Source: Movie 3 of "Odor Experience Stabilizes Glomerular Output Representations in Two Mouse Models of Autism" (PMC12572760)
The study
The authors image the olfactory bulb of awake, head-fixed mice doing a go/no-go task, in which weak target odors must be recognised within stronger background odors, and compare Cntnap2−/−, Shank3B+/− and wild-type mice.

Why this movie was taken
It is the Cntnap2−/− example of three matching movies, one per genotype. GCaMP6f (Thy1 GP5.11 line; mitral and tufted cells) reports calcium. Wide-field fluorescence through thinned bone, 20 Hz, averaged over 10 repeats and 750 ms windows. The methods describe df/f0 relative to the 7 s of air before odor, with broad signal subtracted and fine noise smoothed. Single panel; no colour bar, scale bar or clock visible in the frames supplied. Labels at lower right name Background 1, Background 2 and Target odor: by protocol ethyl butyrate, then limonene 750 ms later (each 0.1% of saturated vapor pressure), then no-go target ethyl propionate (0.025%) after another 750 ms. Training stage is not stated; the last frame is flat blue with labels.

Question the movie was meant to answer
Does activity in the olfactory bulb of this genotype change during the odor sequence, and if so where, when and in what spatial pattern?

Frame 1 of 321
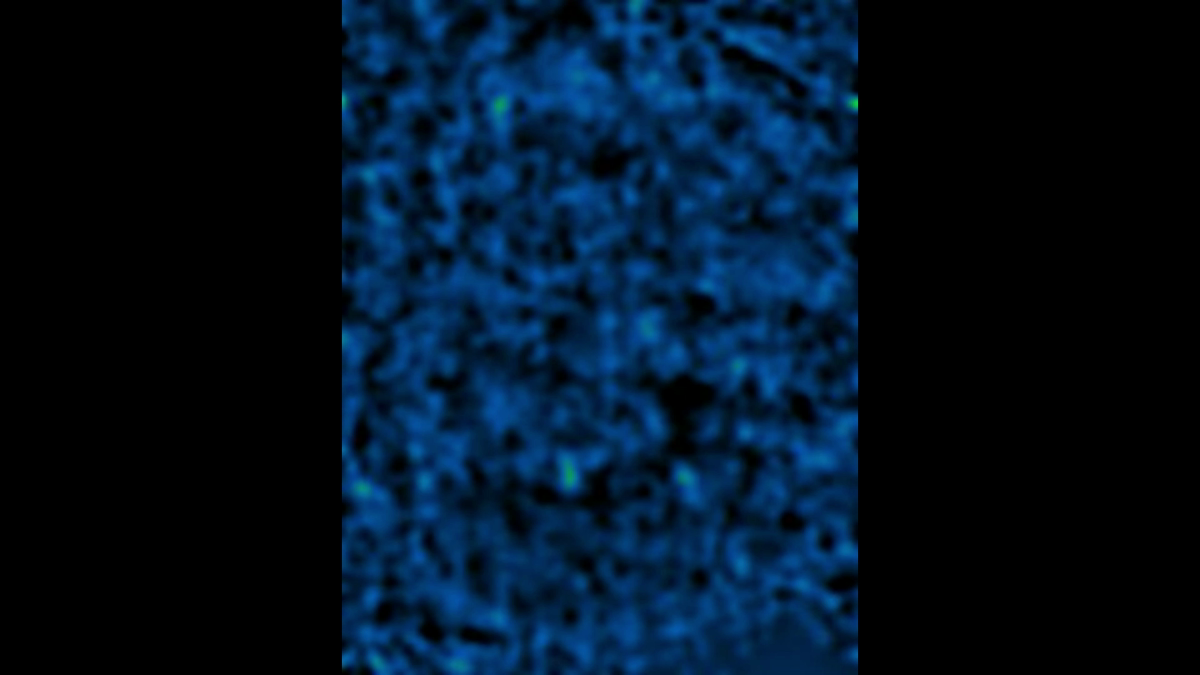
The dorsal olfactory bulb is at rest here, before any odor label has appeared. Sensory neurons expressing the same odorant receptor send their axons to the same few glomeruli, where they excite the apical tufts of mitral and tufted cells. These output cells carry the signal to olfactory cortex, while periglomerular, short-axon and granule cells inhibit them and adjust gain. GCaMP6f sits in the mitral and tufted cells, so a compact bright spot would most likely be the pooled dendritic calcium of one glomerulus, reflecting both sensory input and local inhibition.

This mouse lacks Cntnap2, whose product, Caspr2, helps cluster Kv1 potassium channels on axons; in other brain regions its loss alters excitability and inhibitory circuits. The sequence tests how the bulb represents a weak target arriving on top of two stronger backgrounds, whose glomeruli may overlap with the target's or suppress its response.

For now the output cells hover around their air baseline: calcium fluctuates weakly in a mottled pattern across the field, with no coherent glomerular map. The few slightly brighter spots could be spontaneous, sniff-coupled activity in single glomeruli, but residual noise could produce them too. Spots that return during odor would support the glomerular reading.

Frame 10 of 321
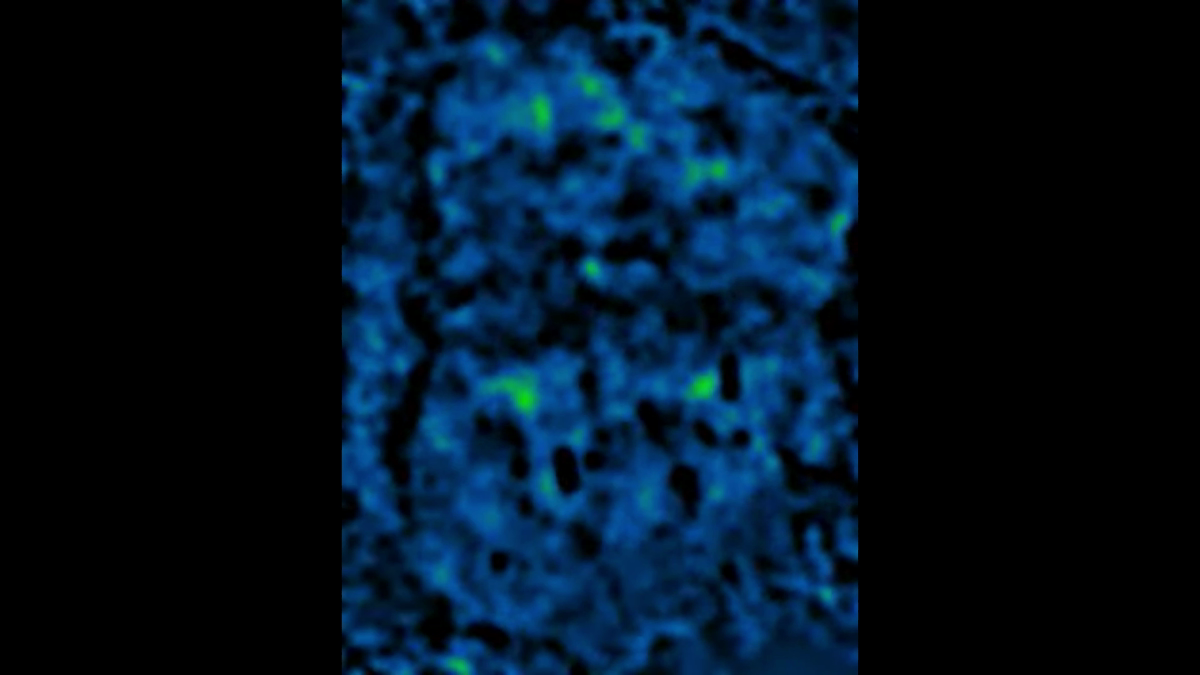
The output cells are leaving their air baseline in a patterned way, although no odor label is shown yet. Calcium rises by frame 5 in a cluster of spots in one half of the field, strongest around frame 7, then in two spots in the other half that are faint at first and clearly brighter by now. The quieter strip between the halves is probably the midline between the two bulbs; a small spot inside it, lit from frame 3, could be vascular. The compact foci persist, as expected if mitral and tufted dendrites in particular glomeruli are being driven together.

In the second half, several sites fall below their surroundings together. The clearest are elongated, about twice as long as wide, and two were slightly brighter than their surroundings in frame 1. Their shape and shared timing fit short vessel segments, whose blood content or small displacement alters fluorescence, better than separately inhibited glomeruli. Lateral inhibition or subtracting the broad signal could still darken patches.

A pattern surviving ten-repeat averaging suggests trial-locked activity, perhaps changed sniffing or odor arriving before its label, though one large event in a few repeats could also survive; the frames cannot separate these.

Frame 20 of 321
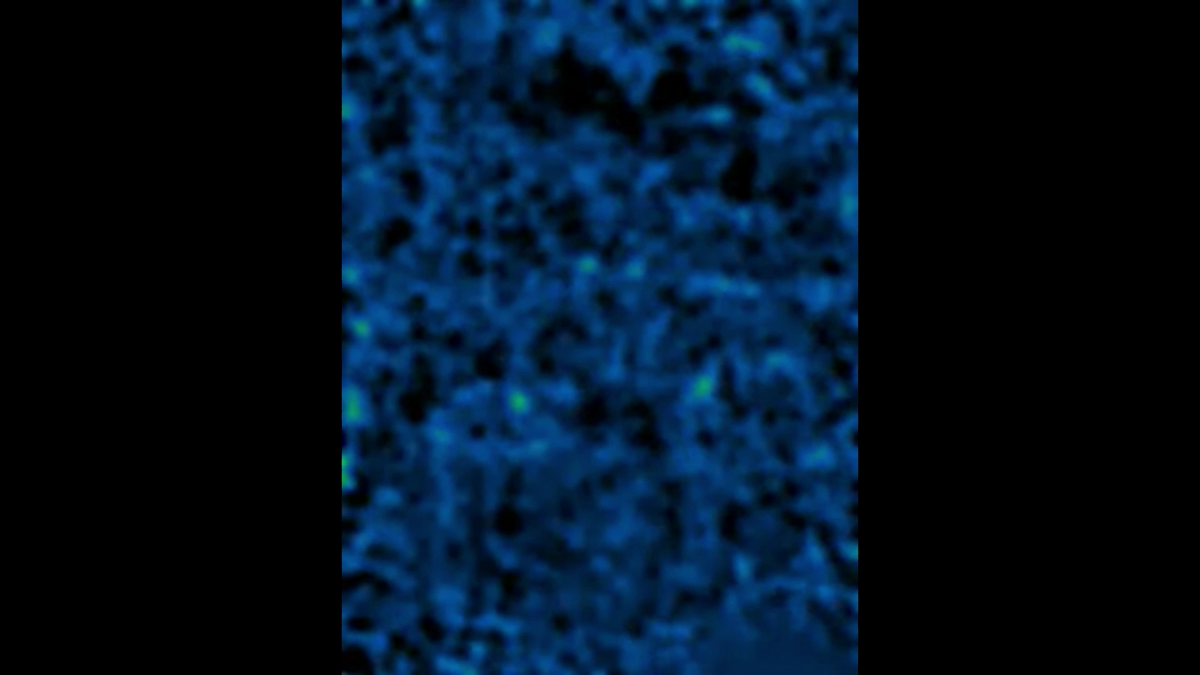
The output cells are returning toward their air baseline, and the two halves of the field do so at different rates. In the half with the larger cluster, calcium has clearly thinned by frame 14, is level with its surroundings by 16, and by 20 much of that site lies below them. The two foci in the other half outlast it, still faintly visible in the same places, so they are more likely real glomeruli than passing noise.

The elongated dark sites in that half also fill in, mostly late and all together. Rising and dark sites thus relax over a similar period, as if a shared trial-locked drive, perhaps a change in sniffing or arousal, had ended; the blood flow or slight tissue movement that accompanies it could account for the elongated sites. The dip at the former cluster could be inhibition outlasting excitation, but blood flow or the broad-signal subtraction could also produce it.

Because the pattern largely dissolves with no odor label shown, an early odor response now seems less likely.

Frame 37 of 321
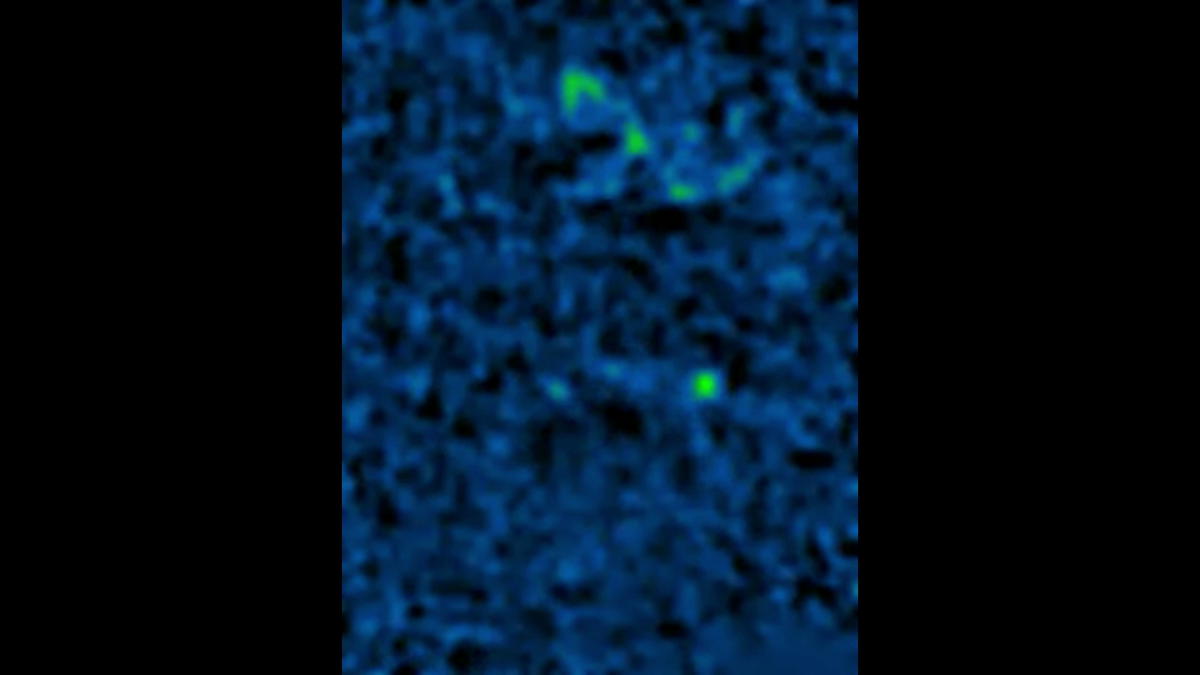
Mitral and tufted cells in the half with the earlier cluster swing from suppression back to excitation. Their calcium sinks further until about frames 26-29, then recovers by 34, and by 37 several foci stand out across much of the same territory. Rather than settling at baseline, as I suggested at frame 20, this region undershoots and rises again. Granule and periglomerular inhibition could outlast one bout of input and then lift, or sniffing or arousal could vary slowly; blood-volume changes could also mimic the dip.

In the other half, one focus fades around frames 23-26, then brightens from 29 and holds its place through 37, strengthening its case as a glomerulus. Its former partner fades without clearly returning. The two halves are therefore not locked together: this focus peaks while the cluster region is still low. A short streak near the presumed midline flares at 26-29 and fades; its elongated shape suggests a vessel more than a glomerulus.

No odor label has appeared, so this is probably pre-odor variability that later responses must exceed.

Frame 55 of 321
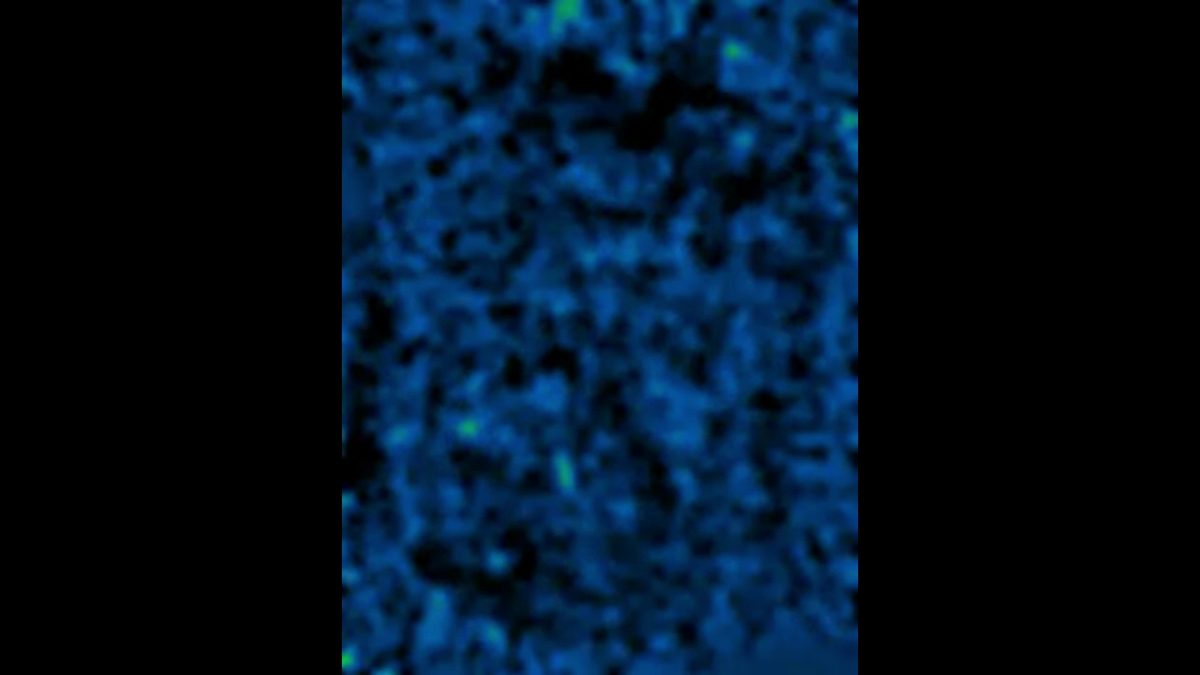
Mitral and tufted cells in the half with the earlier cluster go through a second, coordinated burst. Their foci spread and brighten from frame 40, stay strong through 43-46, weaken by 49 and are gone by 52. By 55 several of those sites lie below their surroundings, repeating the earlier rise and undershoot. Groups of neighbouring glomeruli are therefore probably sharing a fluctuating drive, such as sniffing or arousal, with granule and periglomerular inhibition perhaps outlasting it. Blood flow could also produce such a slow cycle.

In the other half, the compact focus gives way to a broader, slightly displaced patch beside a lasting dark spot. It fades as the cluster does, so the halves now overlap more in time, though a neighbouring glomerulus may have taken over.

At 40-43 tissue margins and a dark strip near the presumed midline stand out, suggesting movement or vascular change; the cluster outlasts the flickering margins, so movement alone is unlikely to explain it.

No odor label has appeared, so this strong pattern raises the pre-odor bar further.

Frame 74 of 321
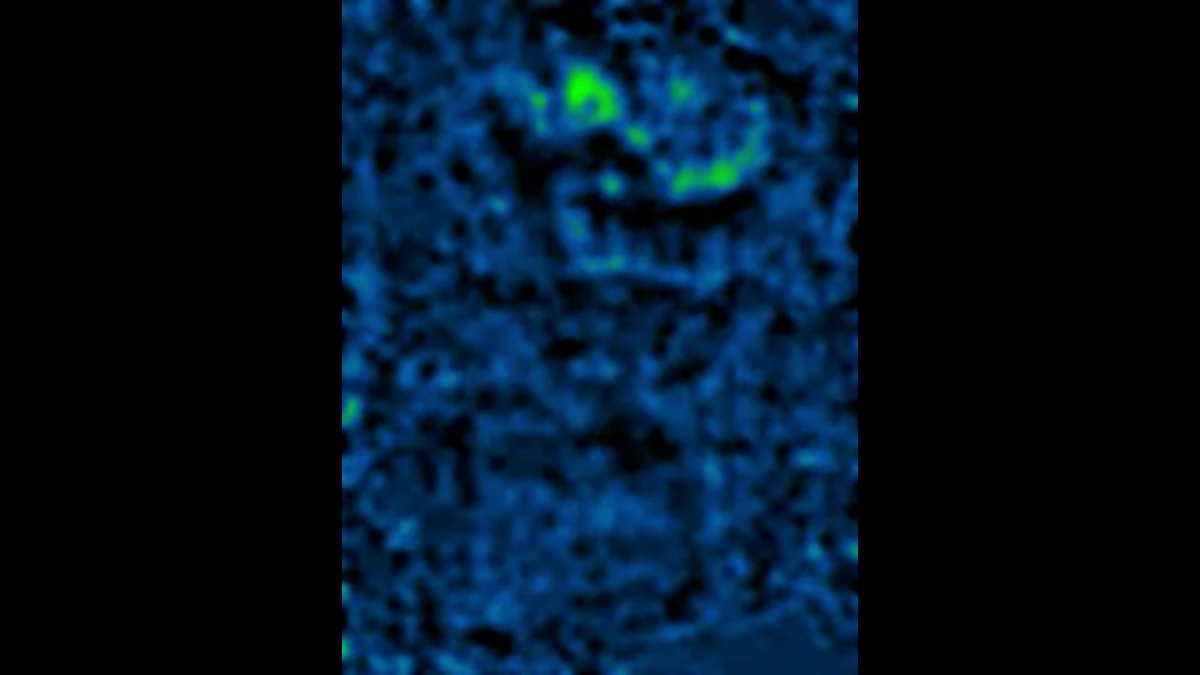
Mitral and tufted cells in the half with the earlier cluster pass through their widest calcium dip so far, then switch back to excitation. The suppression seen at 55 spreads, covers most of their territory around 63-66 and is only partly refilled at 71; by 74 a large focus, smaller spots and an arc stand where much of it was suppressed. This is the second such dip and recovery, after the one between the first two bursts, and its last step, taking only about 0.1 s, is much quicker than the build-up. Synchronized sniffing or arousal, with granule and periglomerular inhibition outlasting each bout, remains plausible.

Blood flow or movement now deserves more weight, however. During the dip, short streaks in the other half shine exactly where elongated sites went dark in the first two bursts, so they vary opposite to the cluster; they fall back to background by 74. Thin lines along the presumed midline and tissue margins brighten with them. Such shapes fit vessels, whose changing blood content alters fluorescence, better than glomeruli. The new arc also borders a dark band, so displacement or vessel absorption may contribute even here.

No odor label has appeared, so this burst still cannot be assigned to odor.

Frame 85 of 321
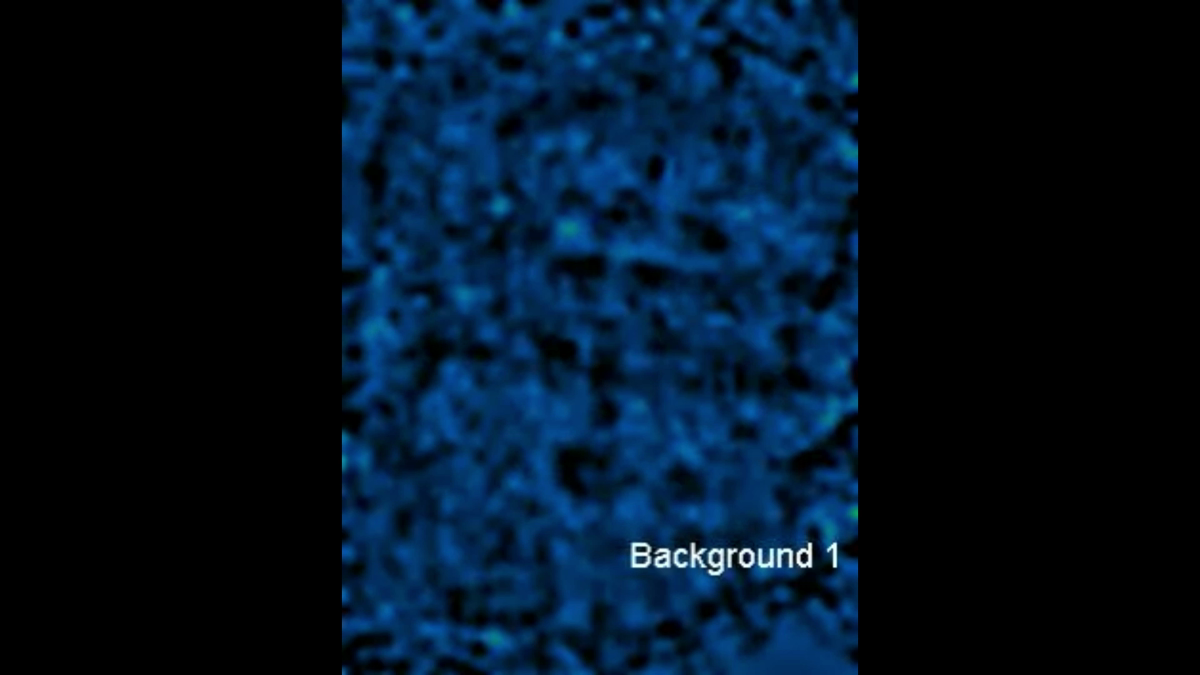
Mitral and tufted cells in the active half finish their third burst and come back near the air baseline just as Background 1 is labelled. Their calcium is strongest across frames 76-79, when the arc seen at 74 has become compact foci. That makes a vessel edge or displacement less likely there than I suggested, and a group of co-driven glomeruli more likely. The foci weaken together by 81, leave only traces at 83 and are gone by 85.

The dark band beside them shrinks over the same period, as expected if their activity recruits lateral inhibition, though broad-signal subtraction would also link the two. A faint thin streak near the presumed midline outlasts the burst, so it probably has a separate, perhaps vascular, origin. In the other half, only one small spot appears briefly.

No odor map accompanies the label yet. Ethyl butyrate may not have been inhaled, or its calcium signal may still be building. This burst preceded the label, so it is probably not a response to it.

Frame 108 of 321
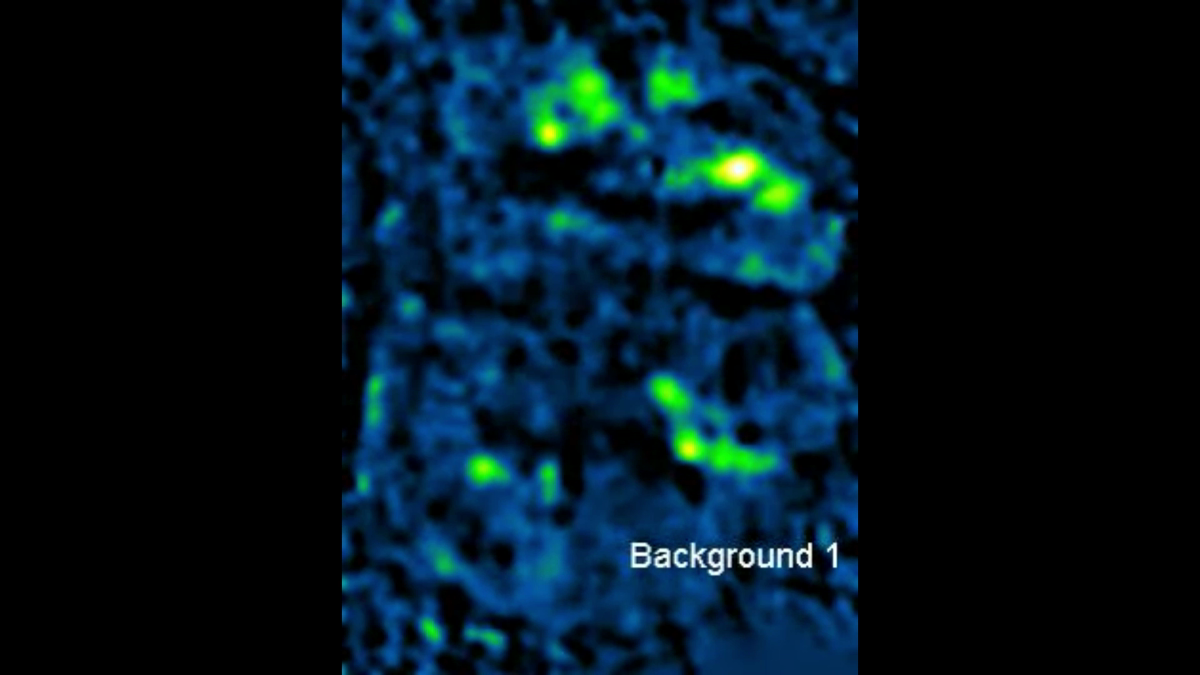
Mitral and tufted cells now produce a strong glomerular map in both halves of the field, the first good candidate for a response to ethyl butyrate. They stay near baseline well after the label appears. Two foci in the upper half and a pair in the lower half then emerge by 104, about 0.4 s after the label if labels follow protocol, and by 108 these have grown and been joined by several others. Receptor-specific input probably reaches the most sensitive or strongly driven glomeruli first, then recruits more; odor arrival and sniff timing could explain the delay.

The foci form a roughly mirrored arrangement across the presumed midline, as expected from paired bulbs receiving the same odor. That favors odor over the earlier, largely one-sided bursts. However, the broad upper cluster returns about as long after the third burst as those bursts were apart, so a sniffing or arousal rhythm may contribute there.

That cluster arises where calcium had been low from 89 to 100, so input may have overcome local inhibition. Dark bands beside the foci fit lateral inhibition, but broad-signal subtraction could also produce them. Narrow streaks at tissue margins are more likely vascular or movement-related.

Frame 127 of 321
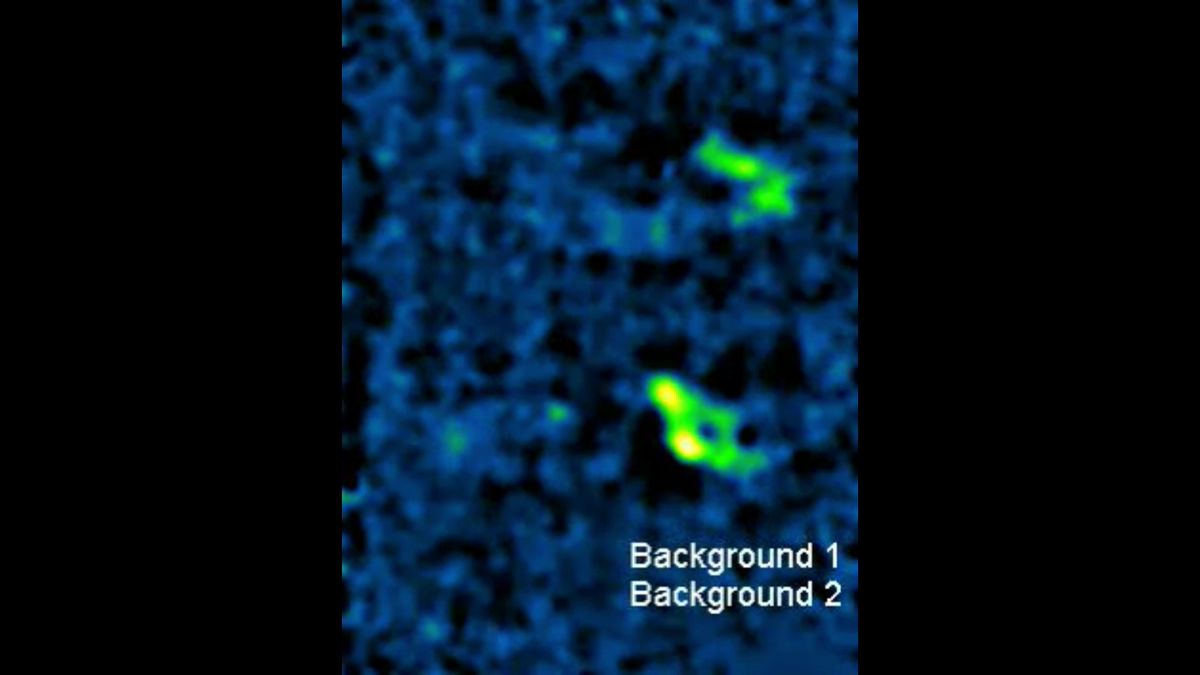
Mitral and tufted cells narrow their response from a broad map to two persistent glomerular groups, one on each side of the presumed midline. In the upper half, a wide cluster spreads until about 111-114 and then collapses to a single focus, which is gone by 127. The brighter pair beside it holds until 117 and then dims. The opposite group strengthens through 117 and barely weakens, while smaller foci in its half fade.

The surviving glomeruli probably receive the strongest ethyl butyrate input, while weaker ones lose drive through receptor adaptation or local inhibition. The roughly paired survivors support an odor response; the cluster that vanished may have been partly sniff- or arousal-related.

Some foci are already fading at 114, before Background 2 is labelled, so limonene probably did not start the narrowing. No strong new foci follow that label, but the first response lagged its label by about 20 frames, so limonene's effect may still be coming.

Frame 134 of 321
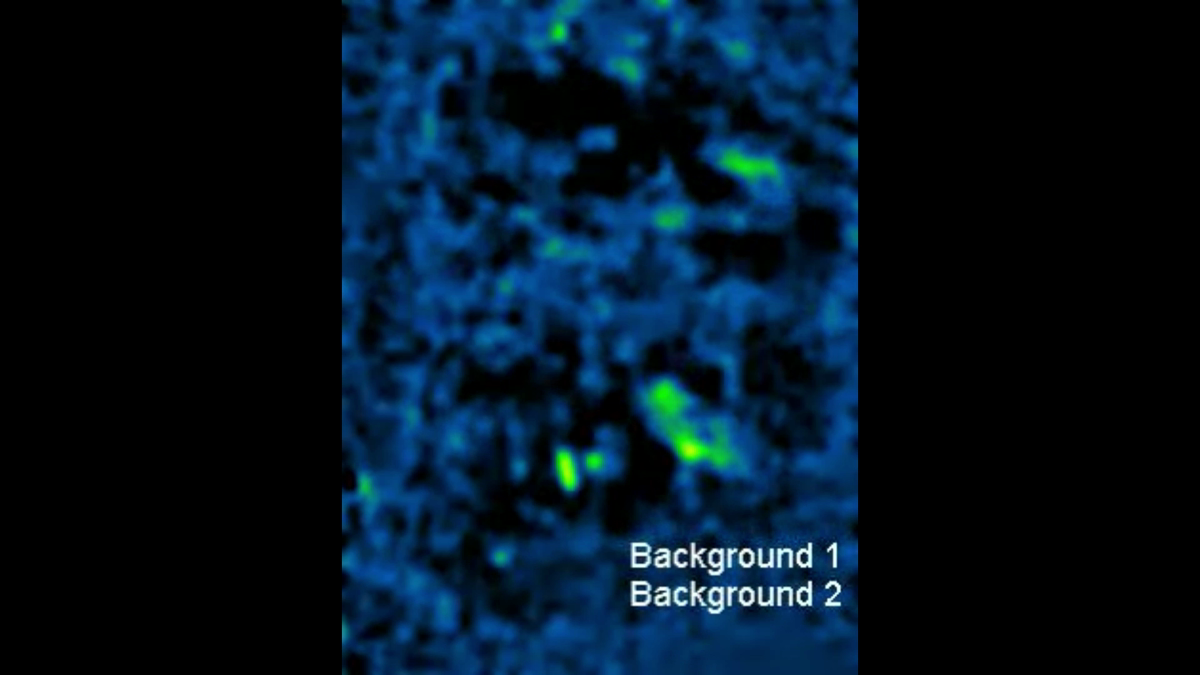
Mitral and tufted cells keep winding down the candidate ethyl butyrate response on both sides of the presumed midline, while suppression deepens around it. The upper group shrinks to one short focus, and the lower group, stable through 117, now clearly dims and loses its side branches. Receptor adaptation or growing local inhibition could cause this paired decline, and limonene may add to it by recruiting lateral inhibition.

Calcium falls below baseline from 131 across a widening part of the upper half, near where the broad cluster collapsed. That resembles the earlier undershoots, so it need not be limonene suppression; blood flow or the broad-signal subtraction could also contribute.

In the lower half, a short streak appears faintly at 131 and brightens through 134, joined by a compact spot. Their timing allows a limonene response, and the spot fits a glomerulus. But the streak's shape, and its coincidence with a dip as in the pre-odor period, make a vessel plausible. No mirrored new map has formed, so limonene's effect remains unproven.

